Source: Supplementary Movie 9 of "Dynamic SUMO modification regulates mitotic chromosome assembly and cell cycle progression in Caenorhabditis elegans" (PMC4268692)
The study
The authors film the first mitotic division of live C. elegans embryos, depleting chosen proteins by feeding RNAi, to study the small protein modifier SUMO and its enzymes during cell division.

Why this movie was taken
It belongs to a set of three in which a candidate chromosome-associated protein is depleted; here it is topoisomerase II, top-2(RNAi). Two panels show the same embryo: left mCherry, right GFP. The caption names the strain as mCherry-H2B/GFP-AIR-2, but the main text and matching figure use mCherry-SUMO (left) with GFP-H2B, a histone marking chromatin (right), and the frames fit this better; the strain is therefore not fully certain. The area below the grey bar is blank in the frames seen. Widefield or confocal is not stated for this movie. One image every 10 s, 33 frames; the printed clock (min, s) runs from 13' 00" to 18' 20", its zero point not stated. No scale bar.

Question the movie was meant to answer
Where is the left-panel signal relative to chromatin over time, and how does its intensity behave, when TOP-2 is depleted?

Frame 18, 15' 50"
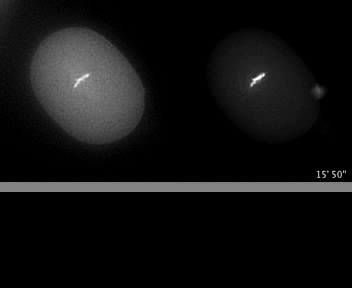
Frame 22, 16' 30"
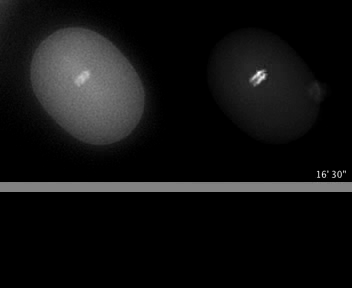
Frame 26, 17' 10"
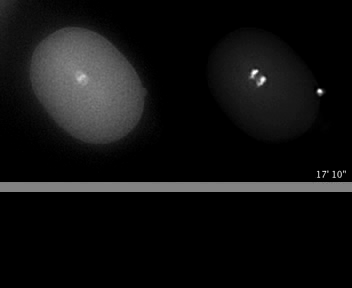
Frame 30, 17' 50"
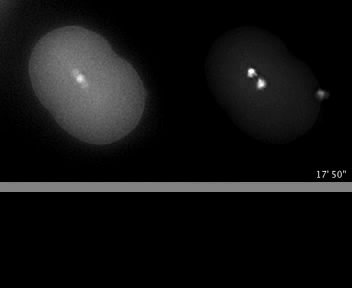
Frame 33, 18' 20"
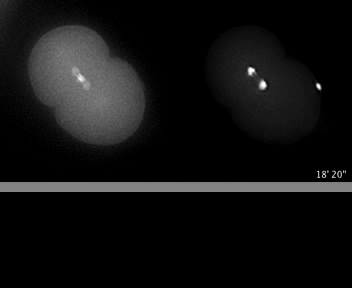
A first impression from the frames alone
SUMO concentrates between tethered sisters, in inverse relation to H2B. From 17'10" the left-panel protein builds a spot and then a rod in the gap. This outshines the lobes over both sets, although H2B there is only thin strands. If the left panel is SUMO, the amount of conjugate does not follow DNA amount. A normal midzone pool (for example on AIR-2) could be enlarged or retained, or the stretched, catenated bridge could itself attract SUMO ligase. The second idea would make SUMO a mark of unresolved or tensed chromatin in anaphase and is the more novel, but the movie cannot separate the two. Part of the gain in peak is narrowing of the earlier patch.

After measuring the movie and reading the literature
SUMO stays packed between tethered sister chromosomes
In the one worm embryo filmed without topoisomerase II, the protein tag SUMO stayed concentrated midway between the joined sister chromosomes, two to three times denser than in two of three comparison embryos and denser still against the third, but a re-measurement shows that it was held and narrowed there rather than built up.

What is missing comes first: there is one top-2(RNAi) embryo, no AIR-2 image in it, and no second bridge-forming movie. Cause cannot be tested here.

In a normal first division SUMO coats the aligned chromosomes, is stripped off in anaphase, and leaves a weak signal on the spindle midzone. In this embryo, without the enzyme that untangles sisters, the two sets part slowly and stay joined by thin histone strands. Between them lies a bright SUMO rod that outshines both sets, although histone there is a small fraction of theirs. That part of the observation is real in 1 of 1 embryo.

The claim that SUMO builds up there did not survive. My first integrals used a wrong axis before separation. With the spindle axis, a fixed slice through the middle falls from 58 at metaphase to about 31 and then stays level, while the rod narrows; the peak rises mainly for that reason. This comes close to one of the first reader's own refuters.

What remains is density. The central slice is 2.0-2.6 times the capg-1 embryo, 2.3-2.5 times one wild type and 5.5-8.4 times the other at 100-130 s, and about three times or more at equal sister distance: 1 embryo above 3 of 3. But at equal time the whole gap holds only 1.1-1.3 times one wild type, 1.4-1.8 times capg-1 and 1.9-2.7 times the other wild type. Much of the effect may be a near-normal pool packed into a shorter gap. At equal distance the whole gap still holds 2.1-2.7 times Movie 6 and capg-1, so some retention is likely, and comparison embryos vary among themselves.

The rod is centred, of nearly fixed length, and wider than the strand. This favours the midzone over DNA-bound SUMO, but widefield blur makes co-localisation useless as a test. Dim lobes partly reflect that nuclear re-import has barely begun.

The paper reports ordinary midzone SUMO, plots top-2 only at metaphase, and says SUMO dynamics were unaltered. The central density in anaphase is not described. The nearest other case is LEM-3, which gathers mid-bridge after top-2 RNAi. I found no report of SUMO there.

I therefore read this as a denser version of a known midzone pool, possibly retained. The deciding test is several top-2 embryos with SUMO, AIR-2 and histone together, measured at matched time and distance, with the bridge cut.

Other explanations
1. Catenated or stretched DNA itself recruits or holds SUMO: about 18%. For: central slice stays high at matched distance; gap SUMO correlates with gap H2B (0.50-0.87). Against: blur in wild-type Movie 6 gives 0.61-0.89, so the correlation decides nothing; rod does not run along the strand and keeps its length; rod 6-8 px wide against 3-4 px for H2B in f29-31; no build-up in the fixed slice. Recruitment de novo is therefore weaker than holding.
2. Narrowing explains the rise in peak within this embryo: accepted as the main cause after f26. It does not by itself explain the higher central slice against the comparison embryos.
3. Embryo-to-embryo variation: about 8%, and it cannot be tested with n = 1. The comparison embryos differ among themselves by about 2-4x in the central slice (4-6 to 12-16).
4. Display scaling or transgene level: about 3%. Metaphase central slices are 58 (top-2), 50, 33 and 68, so top-2 is within their range.
5. Bleed-through from GFP-H2B, or wrong strain: about 1%; the channels are inverse in the gap.
Lobes look dim partly because nuclear SUMO re-import, clear in controls by about 120-140 s, has barely begun.

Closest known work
Nearest: PMC4268692 (source, opened): midzone SUMO in normal late anaphase, near AIR-2, GEI-17-dependent. Left as new: its higher central density in the top-2 movie.
PMC5820297 (opened, passages): LEM-3 at the centre of bridges after top-2, hcp-6 and mcm-7 RNAi; accumulation increased and prolonged with trapped bridges; needs AIR-2. Same: a midzone protein enriched mid-bridge. Differs: not SUMO, and first detected around furrow completion.
PMC6138424 (opened, passages): SUMO and AIR-2 on stabilised ring complexes in oocyte meiosis after mel-28(RNAi). Differs: meiosis, no bridges.
PMC6679583 (opened, passages): SUMO and GEI-17 control BUB-1 between segregating chromosomes in oocytes. Differs: meiosis, no top-2 loss.
PMC10497417 (opened, passages): SUMO-NIP45 processes catenanes in human interphase. No SUMO on bridges in the passages read.
PMC8699595, PMC3411112 (abstracts only): Aurora B at chromatin bridges.

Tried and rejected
Withdrawn: my a check integrals before separation, because two-means clustering put the axis along the plate; a check replaces them and removes the claimed gain and the 1.5x-metaphase ratio. Also withdrawn: onset at 30-40 s; below about 11 px distance the slice includes the chromosome sets, so the excess is clean only from f26-27 (60-70 s). In controls the central signal also recovers late (capg-1 c. 10 to 16; Movie 6 c. 10 to 13), so 'regains little' was wrong.
Saturation, duplicated frames and misregistration: not found. H2B-SUMO pixel correlation: not discriminating. capg-1 movie: no H2B bridge seen, so not a second bridge condition. First crop of the main movie cut the spindle and was not used. Supplementary Movie 8 was not opened (limit of five movies used).

